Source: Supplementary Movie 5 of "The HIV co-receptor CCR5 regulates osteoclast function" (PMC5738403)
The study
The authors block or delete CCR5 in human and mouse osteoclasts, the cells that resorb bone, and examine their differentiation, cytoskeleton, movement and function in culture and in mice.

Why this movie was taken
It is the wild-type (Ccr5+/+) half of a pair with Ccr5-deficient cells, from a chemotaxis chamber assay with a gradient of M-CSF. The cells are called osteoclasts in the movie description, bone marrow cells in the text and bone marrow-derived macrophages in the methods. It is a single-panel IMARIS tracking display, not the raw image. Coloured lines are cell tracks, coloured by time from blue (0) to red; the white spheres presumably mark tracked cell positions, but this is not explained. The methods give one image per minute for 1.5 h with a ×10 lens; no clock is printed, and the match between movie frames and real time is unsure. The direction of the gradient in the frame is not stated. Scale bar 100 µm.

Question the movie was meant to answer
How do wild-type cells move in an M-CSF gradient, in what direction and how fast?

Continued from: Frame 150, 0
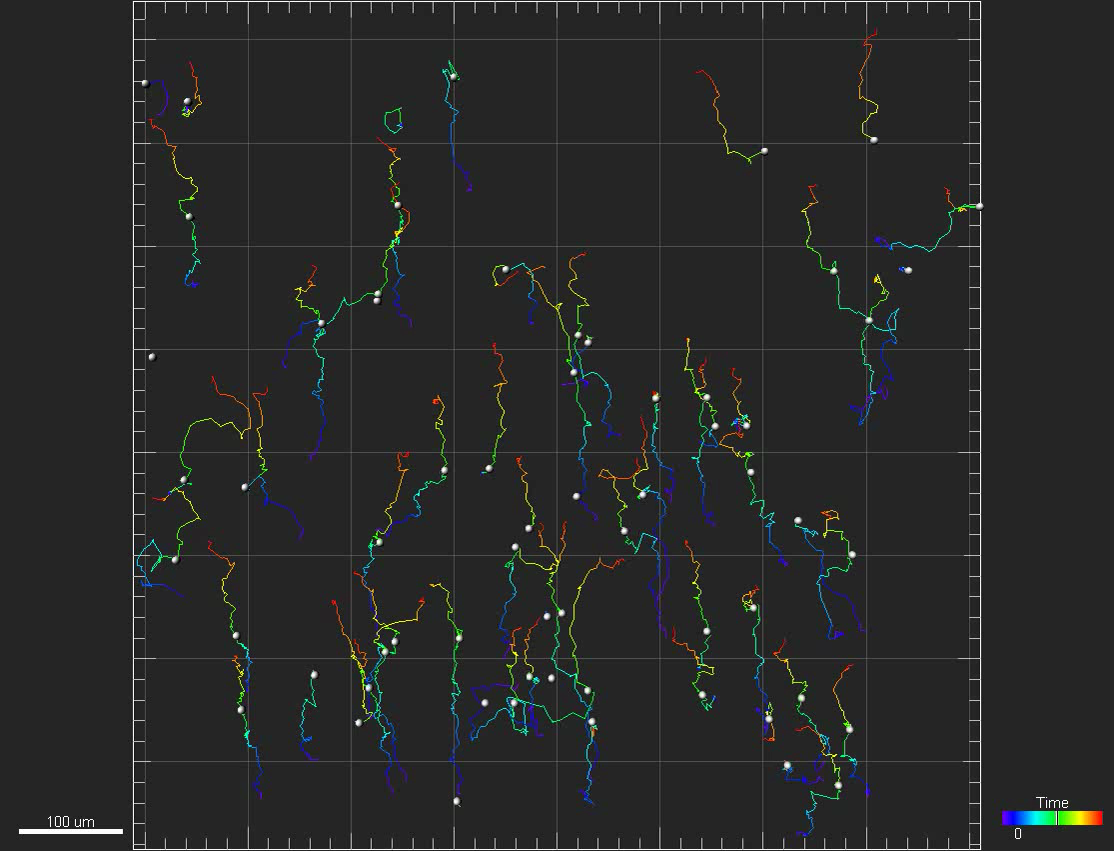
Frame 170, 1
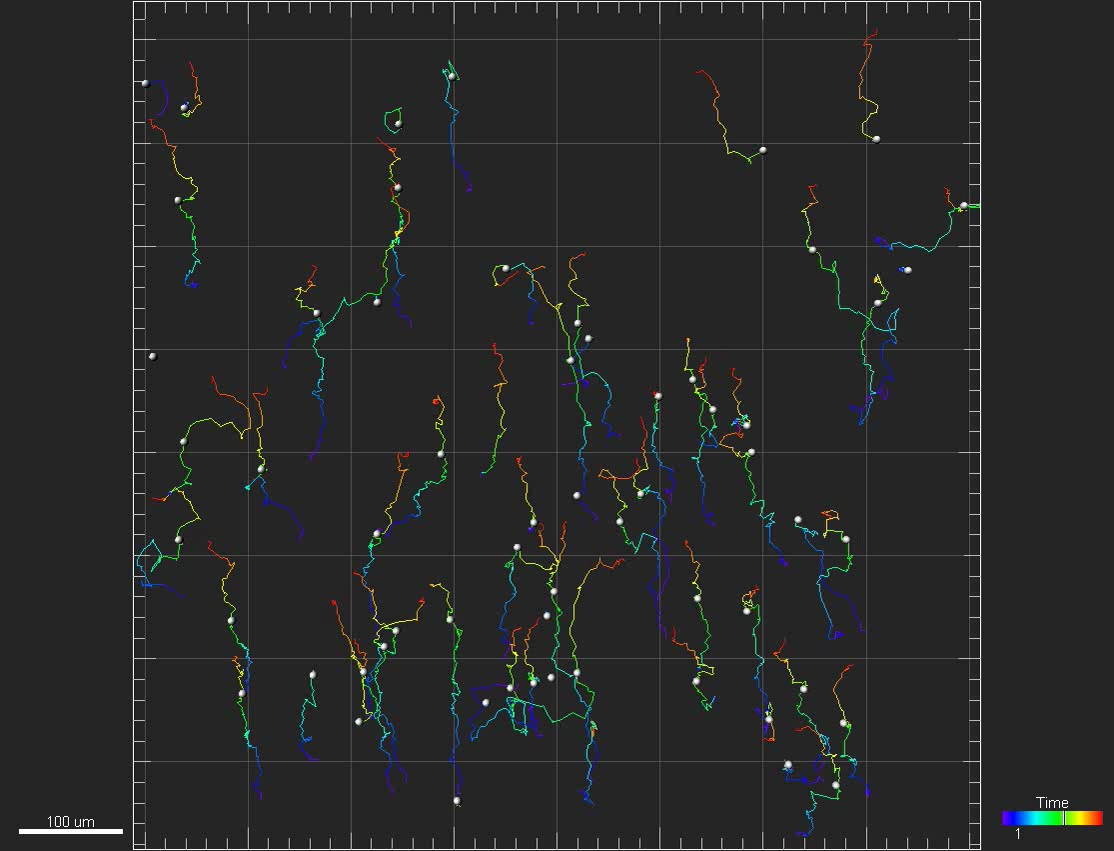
The wild-type cells keep their shared heading, and the two fastest are cells that had long stayed still. At one image per minute, 7 minutes passed, and the display's clock turns from 0 to 1 at about its sixtieth step, which fits hours. One late starter on a flank gains about 38 µm (over 5 µm/min), and another in the central group about 33 µm, while many others advance 14–22 µm (2–3 µm/min). About half of the initially still cells have now left. Waiting is therefore not failure to respond: such cells probably polarise late or release firm adhesions late, then crawl as well as early movers.

The basal-cluster cell that turned onto the axis climbs another 20 µm, so its corrected polarity is lasting. The stalled base cell's position vanishes well behind it, probably a tracking gap, giving no evidence of fusion between them. The cell that had stopped beside a near-still neighbour also turns onto the axis and climbs roughly 25 µm away before its own position drops out, so that contact was transient.

A cell that had run sideways to the field's edge comes back about 10–15 µm, so its front is not locked in one direction.

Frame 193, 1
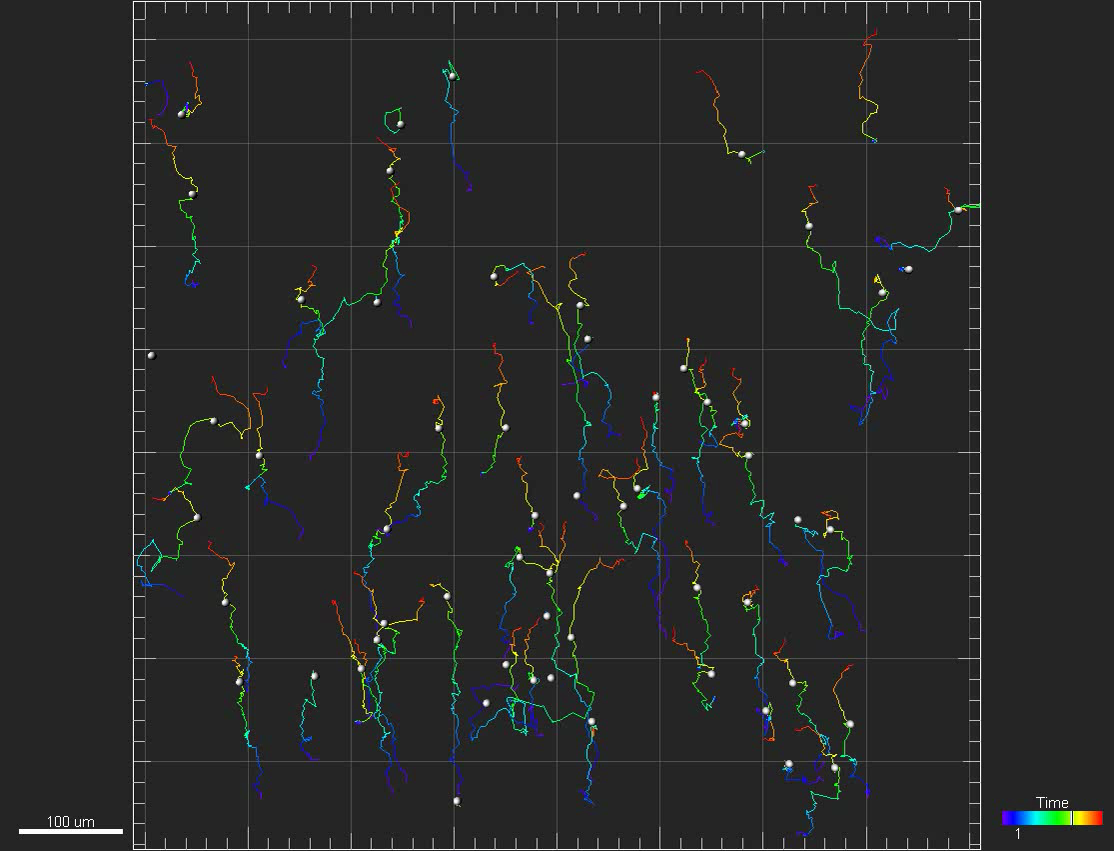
The wild-type cells still climb the shared axis, but many now take modest steps, so shared polarity persists without a uniform speed. At one image per minute, about 8 minutes passed. The cell that left the basal cluster gains about 35 µm (over 4 µm/min), extending its recovered heading, while several others gain 15–25 µm. Probably M-CSF signalling keeps renewing protrusion at one front, with traction varying as adhesions turn over.

Steering remains loose: a flank cell first climbs, then arcs sideways, covering about 35 µm overall, and another cell moves about 17 µm nearly perpendicular to the axis.

A position reappears on the track where the stalled base cell had vanished, well behind its former neighbour. It is probably the same cell picked up again, which further weakens fusion. Other positions appear or vanish, probably through similar gaps.

Late departures continue: one central-group cell that had waited more than 50 minutes climbs steadily, and one near the leading edge begins to move off. Fewer than half of the initially still cells now remain at their starts, so arrest is a reversible state in many of them.

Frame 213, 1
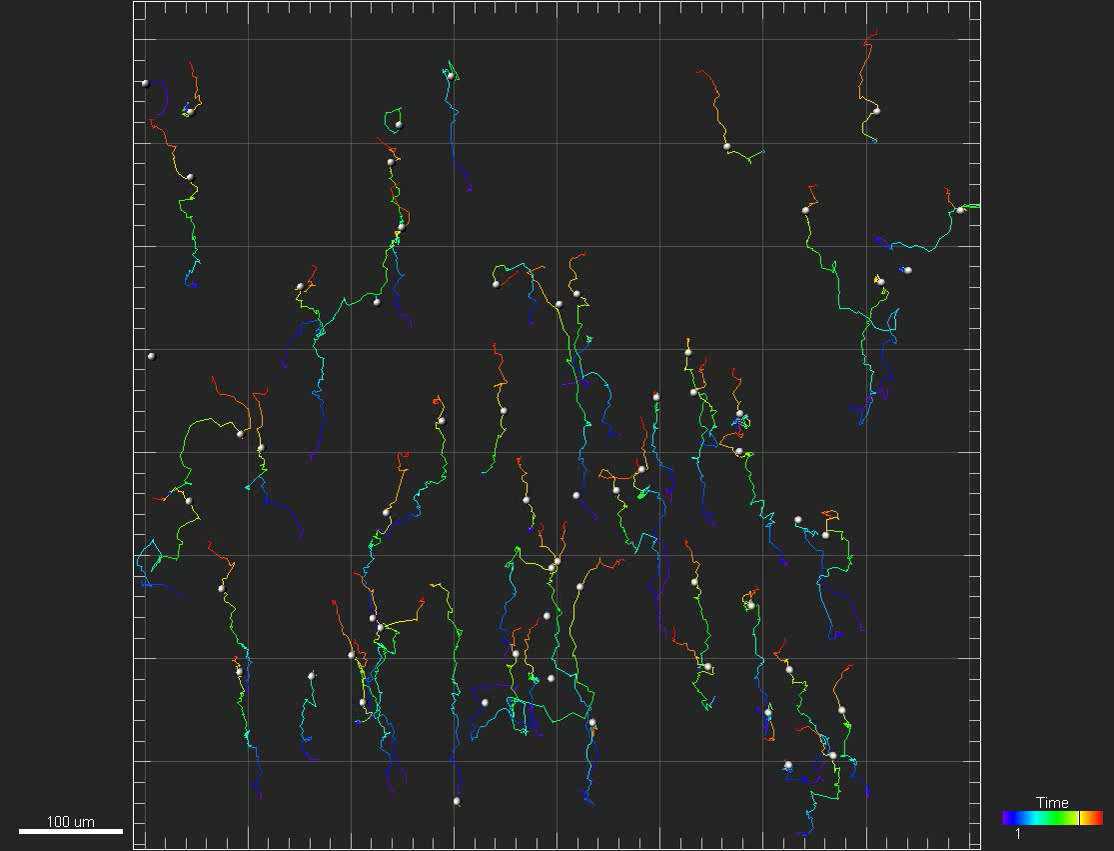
Most wild-type cells still climb the shared axis with modest, well-polarised steps of about 14–19 µm, but a few commit much more strongly. At one image per minute, 7 minutes passed, giving typical movers 2–3 µm/min. What is probably the cell that recovered from the basal cluster gains about 48 µm (near 7 µm/min) and speeds up as it goes, so the turn onto the axis led to a durable heading. Faster traction, easier rear release or both could produce this acceleration.

Other cells keep moving off-axis. The flank cell that arced sideways runs another 28 µm, now slightly backward, and a central-group cell moves about 30 µm sideways until it lies beside an advancing neighbour. Both positions persist, so there is no sign of fusion.

Further long-still cells leave: one near the leading edge moves about 27 µm and one in a lower group about 20 µm after roughly 70 minutes of waiting, while another in the central group climbs about 15 µm. Only about a third of the initially still cells now hold their starting places. Several positions appear or vanish, including one on a previously advancing track, which may reflect tracking rather than arrival or loss.

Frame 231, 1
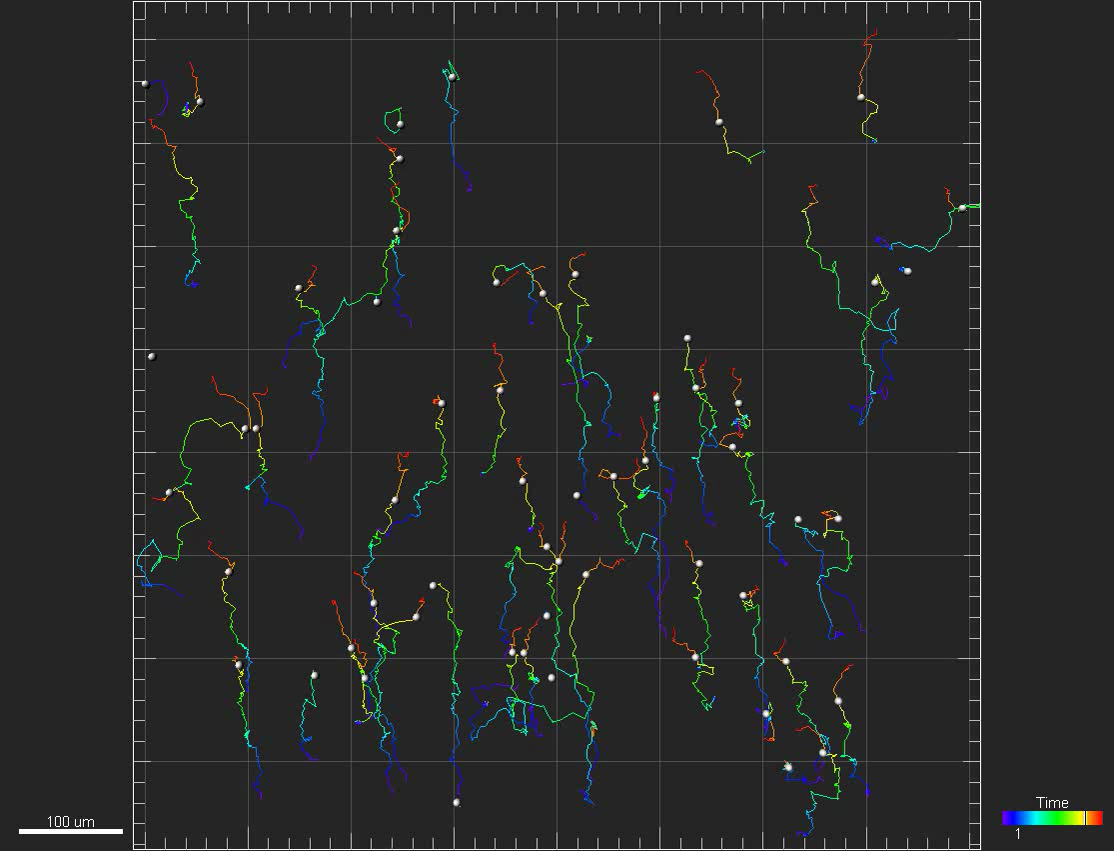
The wild-type population continues to climb the shared axis at a moderate, fairly even pace, with many cells gaining 13–25 µm. At one image per minute, 6 minutes passed, so typical movers make 2–4 µm/min. The cell that recovered from the basal cluster slows sharply, to about 14 µm, while still heading forward. Its surge was therefore transient: direction outlasted speed, probably because traction and rear release fluctuate.

The largest move is again off-axis: a cell on one side of the central group runs about 35 µm sideways, mostly early, toward a near-still neighbour. That neighbour's position has just reappeared at the end of its track, so its disappearance was probably a tracking gap.

On one flank, the cell that arced sideways stops moving backward as a climbing neighbour draws up within about 10 µm. Both positions persist, so this shows close approach, not fusion.

Cells that waited longest are now among the better climbers, two of them gaining about 25 µm. Only about a third of the initially still cells remain at their starts, and these may be firmly attached or non-viable.

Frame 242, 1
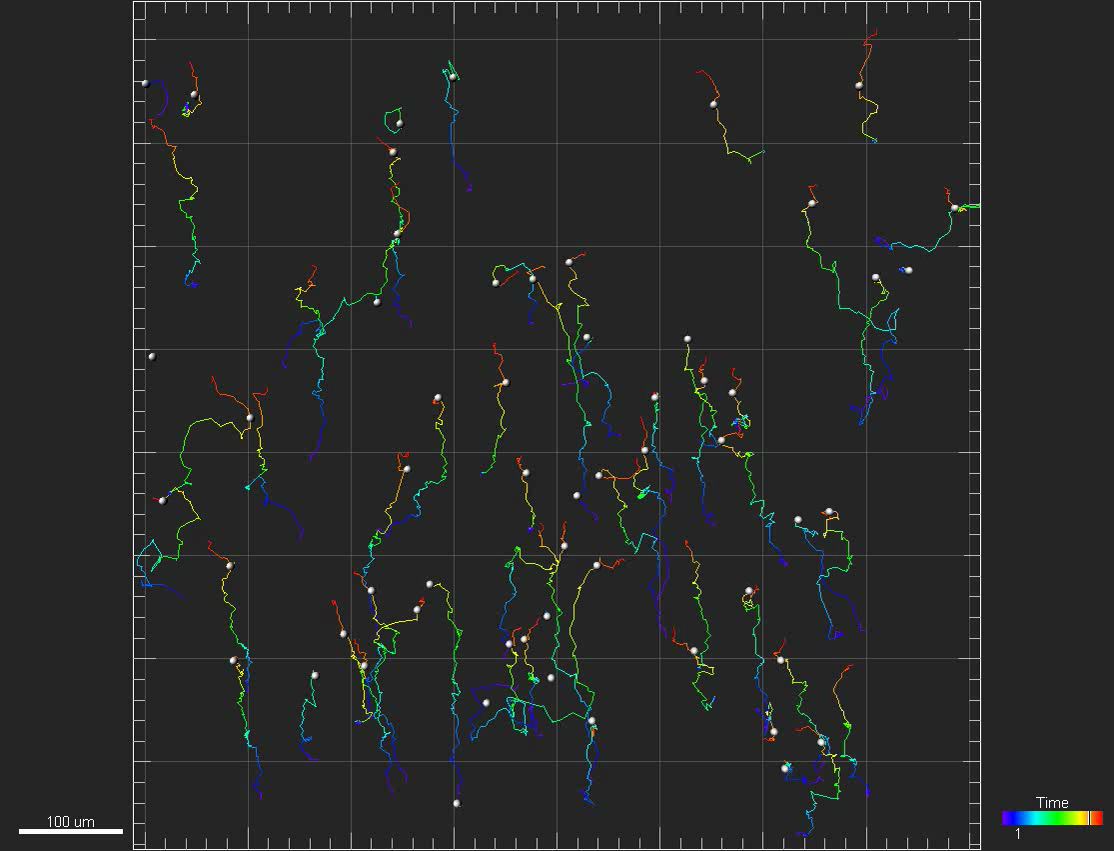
The wild-type cells keep their forward bias, but this short interval shows small steps, brief surges and changes of heading. At one image per minute, 4 minutes passed. One cell beside the central group surges about 32 µm, mostly along the axis (roughly 8 µm/min), while many others gain only 9–18 µm, late starters among them. Probably its front found good traction as the rear released, with M-CSF setting direction more than pace.

What is probably the cell that recovered from the basal cluster advances about 13 µm but now bends obliquely, so its corrected heading is no longer firmly held. Two others step 11–14 µm mostly sideways, and one at the base slips back about 18 µm.

On one flank, the two close neighbours are now marked by a single position. Fusion is possible in this lineage, but the routes drawn onward from there diverge, favouring close contact with a tracking gap. A second nearby pair also loses one position, equally unresolved. The minority of cells that never left their starts remain still.

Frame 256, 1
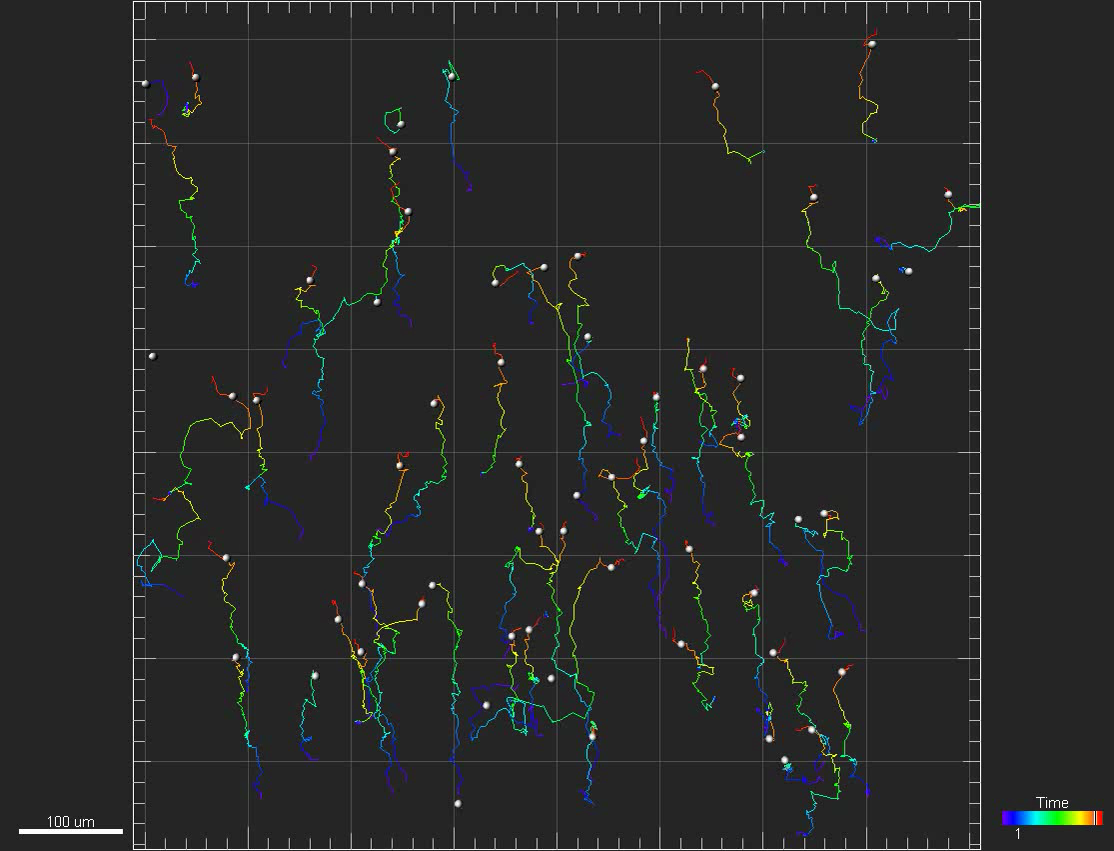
The wild-type cells keep climbing the shared axis, and one contact now resolves. The two flank neighbours that had been marked by a single position are tracked separately again. They diverge to about 24 µm apart, one obliquely and the other mostly staying close to the axis, which strongly favours transient contact with a tracking gap over fusion.

At one image per minute, 5 minutes passed. The fastest cell, near the leading edge, gains about 42 µm (about 8 µm/min), while many others gain 13–20 µm. It is a late starter that sat still until about minute 70, so long arrest leaves the crawling machinery fully able to surge, probably as an M-CSF-biased front pulls on yielding rear adhesions.

The cell that recovered from the basal cluster moves another 14 µm, almost purely sideways, so its corrected heading was long-lived but not permanent. Another cell shifts about 19 µm sideways, chiefly late, and the base cell slips back about 15 µm. Several positions reappear on advancing tracks, probably after tracking gaps; a minority of cells have still never left their starts.

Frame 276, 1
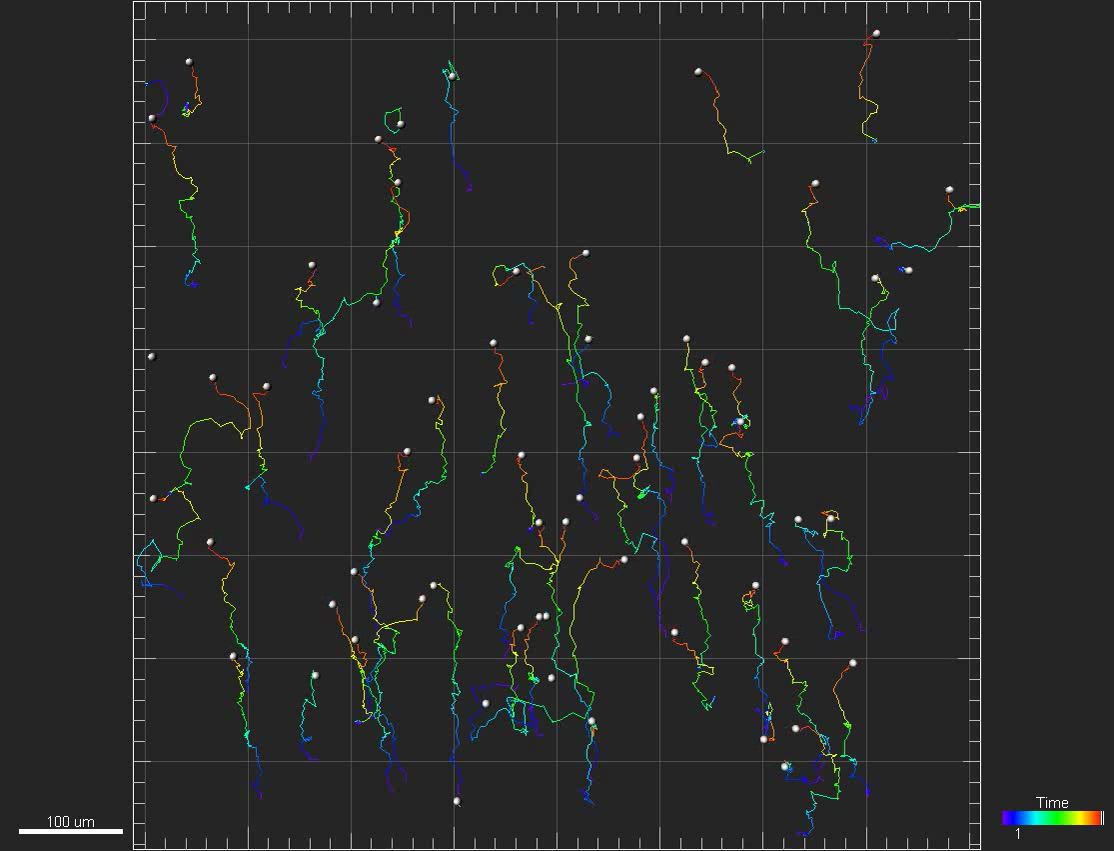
The wild-type cells end as they began, crawling with a strong shared bias but loose individual steering. At one image per minute, 7 minutes passed, and the run is one step from its end, about 98 minutes after its start. Most movers gain 13–25 µm (2–4 µm/min), and one turns from a slightly sideways path to advance about 30 µm. The longest completed routes, up to roughly 250 µm, give a net 2.6 µm/min at best and probably reflect persistent M-CSF-biased protrusion.

The two flank neighbours separate further, to about 50 µm, confirming that they did not fuse. The base cell regains about 15 µm, while the cell that recovered from the basal cluster still bends obliquely. Ahead of the central group, two cells converge to just under 30 µm before one position vanishes, still too far apart to suggest contact.

About a third of the initially still cells have never left. They could be firmly attached, unpolarised or non-viable; the tracks cannot separate these. Flow alone still fits poorly, but the unmarked gradient leaves chemotaxis inferred.

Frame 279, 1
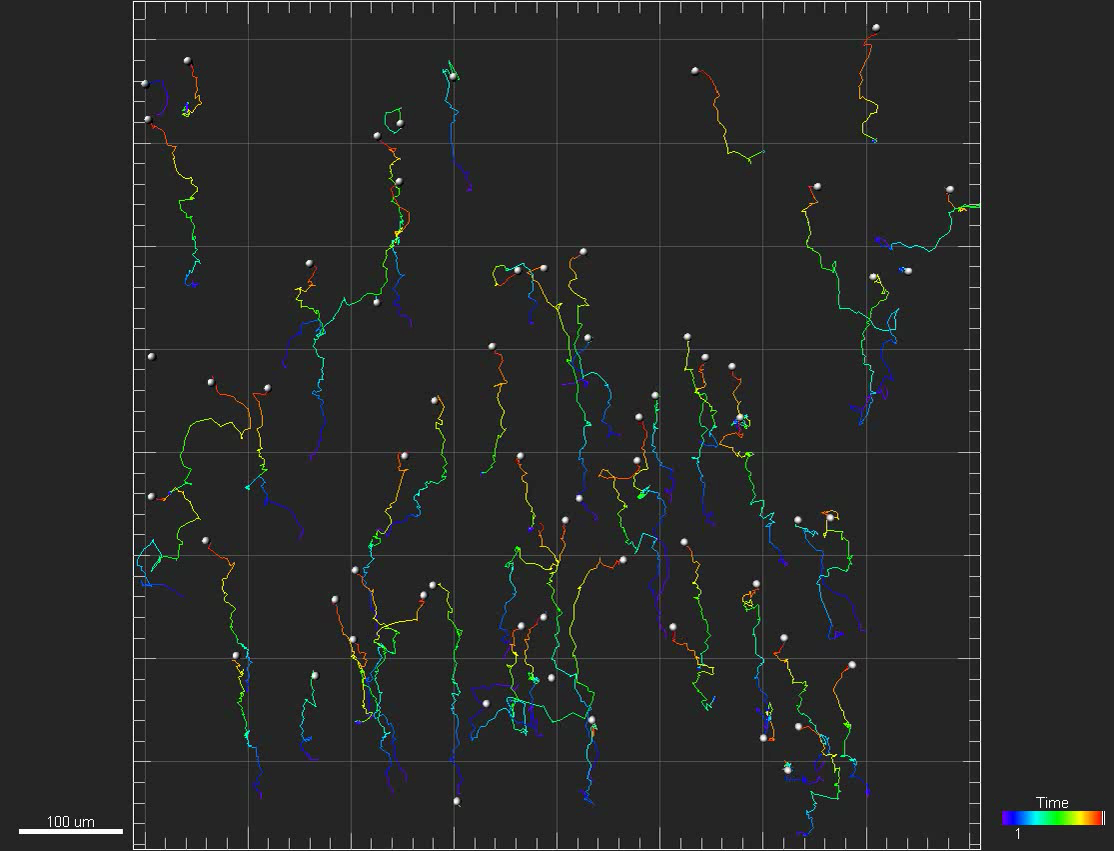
The wild-type cells take only one more small step before tracking ends, too short to show any change in speed or heading. Most shift 5 µm or less. A few gain about 4–5 µm along the shared axis, while others step sideways or slip back 3–5 µm. If this is one recorded minute, such steps fit the earlier 2–5 µm/min, although the smallest are near tracking jitter. Over a minute, local protrusion and retraction probably mask the M-CSF bias, which becomes clear only over longer runs.

Ahead of the central group, what is probably the position that vanished after two cells converged reappears about 25 µm from its neighbour. I would therefore close that question in favour of a tracking gap over fusion. In the lower central group, two positions about 6 µm apart become one, so contact, fusion and lost tracking remain possible there. Paused cells still stay put.

